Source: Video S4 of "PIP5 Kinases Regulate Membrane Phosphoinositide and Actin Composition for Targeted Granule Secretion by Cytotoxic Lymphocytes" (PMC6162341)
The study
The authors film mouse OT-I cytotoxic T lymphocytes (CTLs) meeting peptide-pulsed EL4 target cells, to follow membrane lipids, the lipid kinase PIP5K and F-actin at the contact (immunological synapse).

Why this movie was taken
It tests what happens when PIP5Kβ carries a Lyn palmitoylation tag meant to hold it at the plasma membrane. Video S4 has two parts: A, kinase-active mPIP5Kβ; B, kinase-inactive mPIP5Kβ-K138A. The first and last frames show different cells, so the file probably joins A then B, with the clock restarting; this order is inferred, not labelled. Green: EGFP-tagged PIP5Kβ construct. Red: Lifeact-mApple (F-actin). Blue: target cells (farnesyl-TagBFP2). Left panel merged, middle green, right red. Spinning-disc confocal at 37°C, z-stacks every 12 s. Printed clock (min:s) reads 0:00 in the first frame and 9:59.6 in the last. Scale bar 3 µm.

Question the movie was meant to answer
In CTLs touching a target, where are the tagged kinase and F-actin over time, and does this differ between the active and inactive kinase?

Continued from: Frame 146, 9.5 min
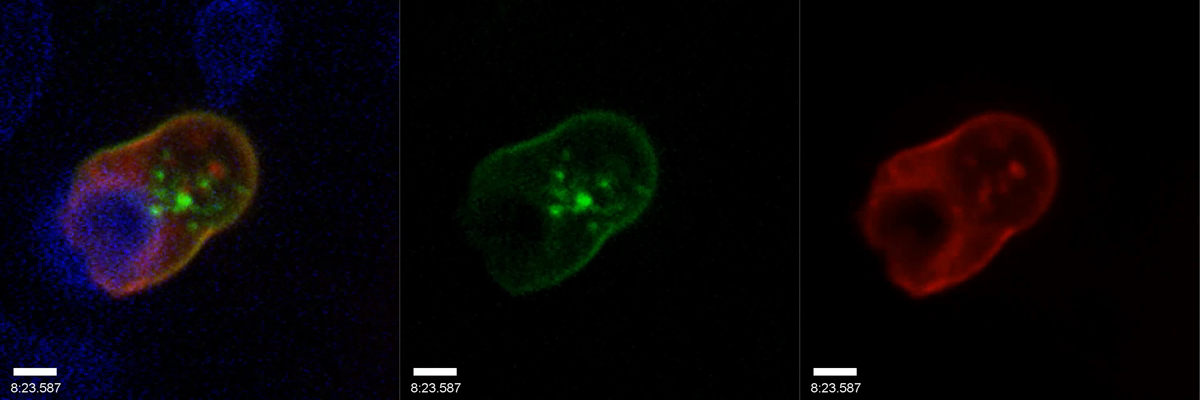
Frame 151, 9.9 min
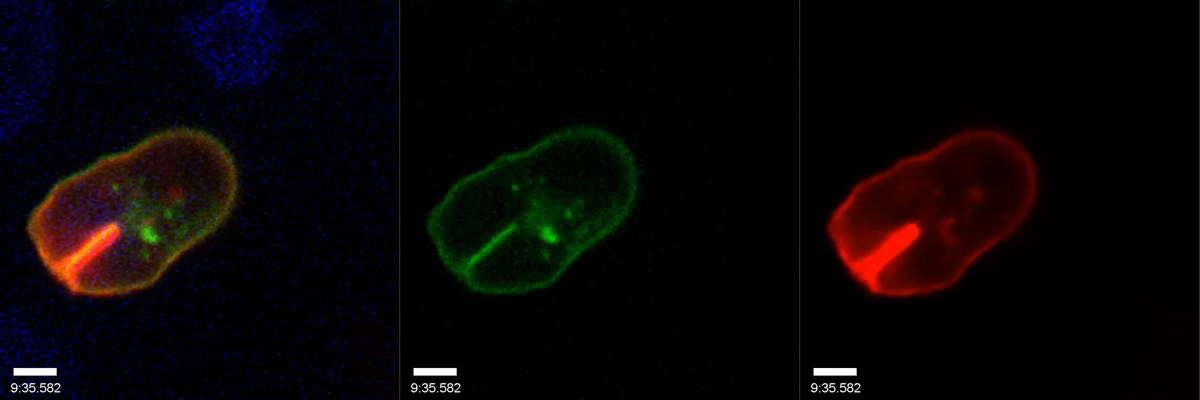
The CTL seems to lose or fold away its open synapse as its two flanges come together. At 8:47 Lifeact brightens in the flanges, which form two lobes separated by a notch around target membrane. By 9:35 that target signal has left the plane, and a straight Lifeact bar, about 5 µm long, runs inward from the notch. A thin K138A line along it is about twice as bright as the cell outline, as expected if two plasma membranes are pressed together in a cleft between the lobes. Lifeact there is at least three times the rear cortex, at the top of the display range, and its band is wider than the cortex and far wider than the K138A line, so actin has probably assembled along both sides beyond two stacked cortices.

The target may have slipped out or moved above the plane; engulfment or death is not shown. Because the contact itself has changed, this actin does not simply reverse the earlier clearance, of which a narrow gap remained at 7:35. K138A now outlines both lobes, so its earlier faintness over the flanges was probably defocus. The kinase-bearing puncta stay near the cleft's inner end, fewer but still forward.

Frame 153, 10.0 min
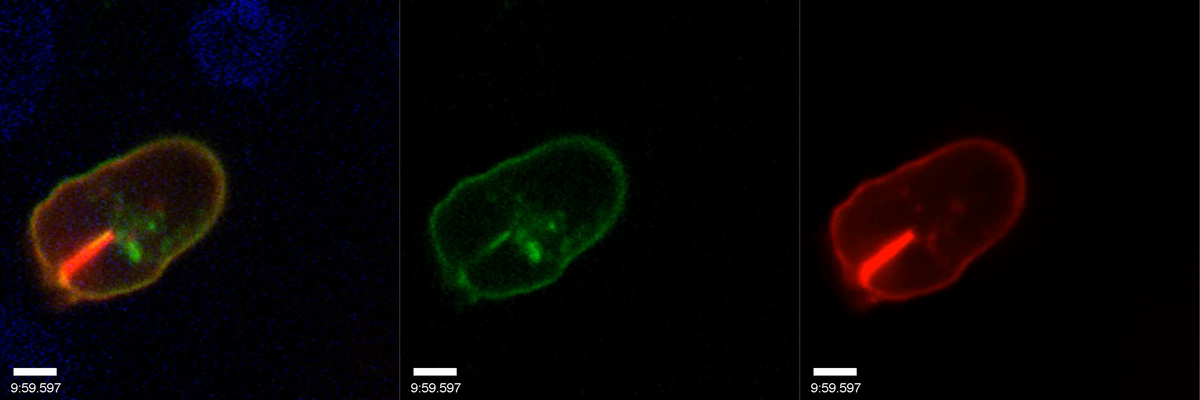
The CTL ends the record still rebuilding its front, with the new actin confined to the straight cleft-like bar. Over these 24 seconds the bar narrows from about 1.4 to 1.1 µm but keeps nearly its full length, while Lifeact fades along the adjoining front edge, so polymerisation has probably slowed there and filaments are disassembling or compacting around the fold. K138A falls along the outer half of the bar, to the level of the cell outline or below, and stays bright at the inner end, while Lifeact stays intense throughout. The paired membranes may be tilting out of plane, and intense Lifeact where K138A is low makes the case for a real actin bundle stronger than one for stacked cortex. A faint, blurred protrusion carrying both labels appears at the cleft mouth. The kinase-bearing puncta stay near its inner end, so these membranes remain forward with no target visible in this plane; killing is not shown.

Across both cells, active anchored kinase accompanied prolonged actin at the contact, whereas K138A remained on a contact that cleared within about a minute. This fits a need for catalysis, but one cell of each cannot prove it.

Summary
Cytotoxic T cells normally form a synapse by polymerising actin against the target, then clearing it from the centre within about a minute, before secretory membranes arrive (PMC4448150). PI(4,5)P2, made by PIP5 kinases, supports this cortical actin.

In part A, the CTL with active anchored PIP5Kβ was already in contact at 0:00. Contact Lifeact fell from about 2.2 to 1.2 times the free cortex by 2:00, rebuilt to about 1.6 times by 3:12, then fluctuated without a lasting cleared centre. An internal kinase pool, probably Golgi or endosomes, lay against the contact. Between 17:36 and 18:24 the actin enrichment was lost as the pool thinned; the pool partly returned, the actin did not, and kinase remained at the contact.

In part B, the K138A cell crawled to its target and engaged it by 1:12. By 2:23 actin had cleared into marginal foci, the outer ring in section, and the actin-poor zone widened to about 8 µm at 3:35. It then narrowed to 2–3 µm by about 6:00, by ring closure or plane drift, and was still open at 7:35. The uropod was gone by 3:35, and kinase-bearing puncta moved forward from 3:59, reaching the contact by about 5:11–6:00. From 8:47 the front folded, and a straight Lifeact bar formed by 9:35. Killing was not visible in either part.

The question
The movie answers partly. Both constructs stayed on the plasma membrane, including the contact, where each was at first only about 0.6 times as bright as on the free membrane. With active kinase, Lifeact at the contact stayed about 1.2 to 1.8 times the cortex from 2:00 to 17:36, then fell below it while kinase there was, if anything, higher. With K138A, Lifeact left the centre by 2:23 and was near cytoplasmic level at 3:35, while K138A at the contact did not change. This fits catalysis, rather than anchoring alone, retaining actin for a time, and other reporting that Lyn-tagged PIP5Kβ blocks actin depletion (PMC6470250). However, there is one cell of each, PI(4,5)P2 is not labelled, and expression may differ. The active cell's first contact was not filmed, so its actin could have returned after an earlier clearance, and its internal pool obscures kinase at the synapse.

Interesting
1. Actin cleared before the internal membranes arrived (2:23 versus 3:59 onward in K138A), so their docking may not be needed for clearance. I am fairly sure of the order in this cell, but the centrosome is unlabelled. Label centrosome and granules, and block dynein.

2. The active-kinase cell kept membranes near the synapse while actin was present, and lost the actin enrichment just as the pool thinned. Actin clearance may therefore be unnecessary for docking, though perhaps not for secretion. I am moderately sure of the positions, but the first approach was not seen, focus may have shifted, and the membranes' identity is a guess. Label Golgi, centrosome and granules, and measure degranulation.

3. A straight, 5 µm Lifeact bar formed in the folded K138A front (9:35–9:59). It may be an actin bundle along a cleft between two lobes. I am fairly sure actin is concentrated there: K138A was doubled, as for two membranes, but Lifeact was at least three times the rear cortex and stayed intense where K138A fell. I am unsure of its structure or cause. Use the full z-stack, a membrane dye, and Arp2/3, formin or myosin II inhibitors, and check how many cells show it.

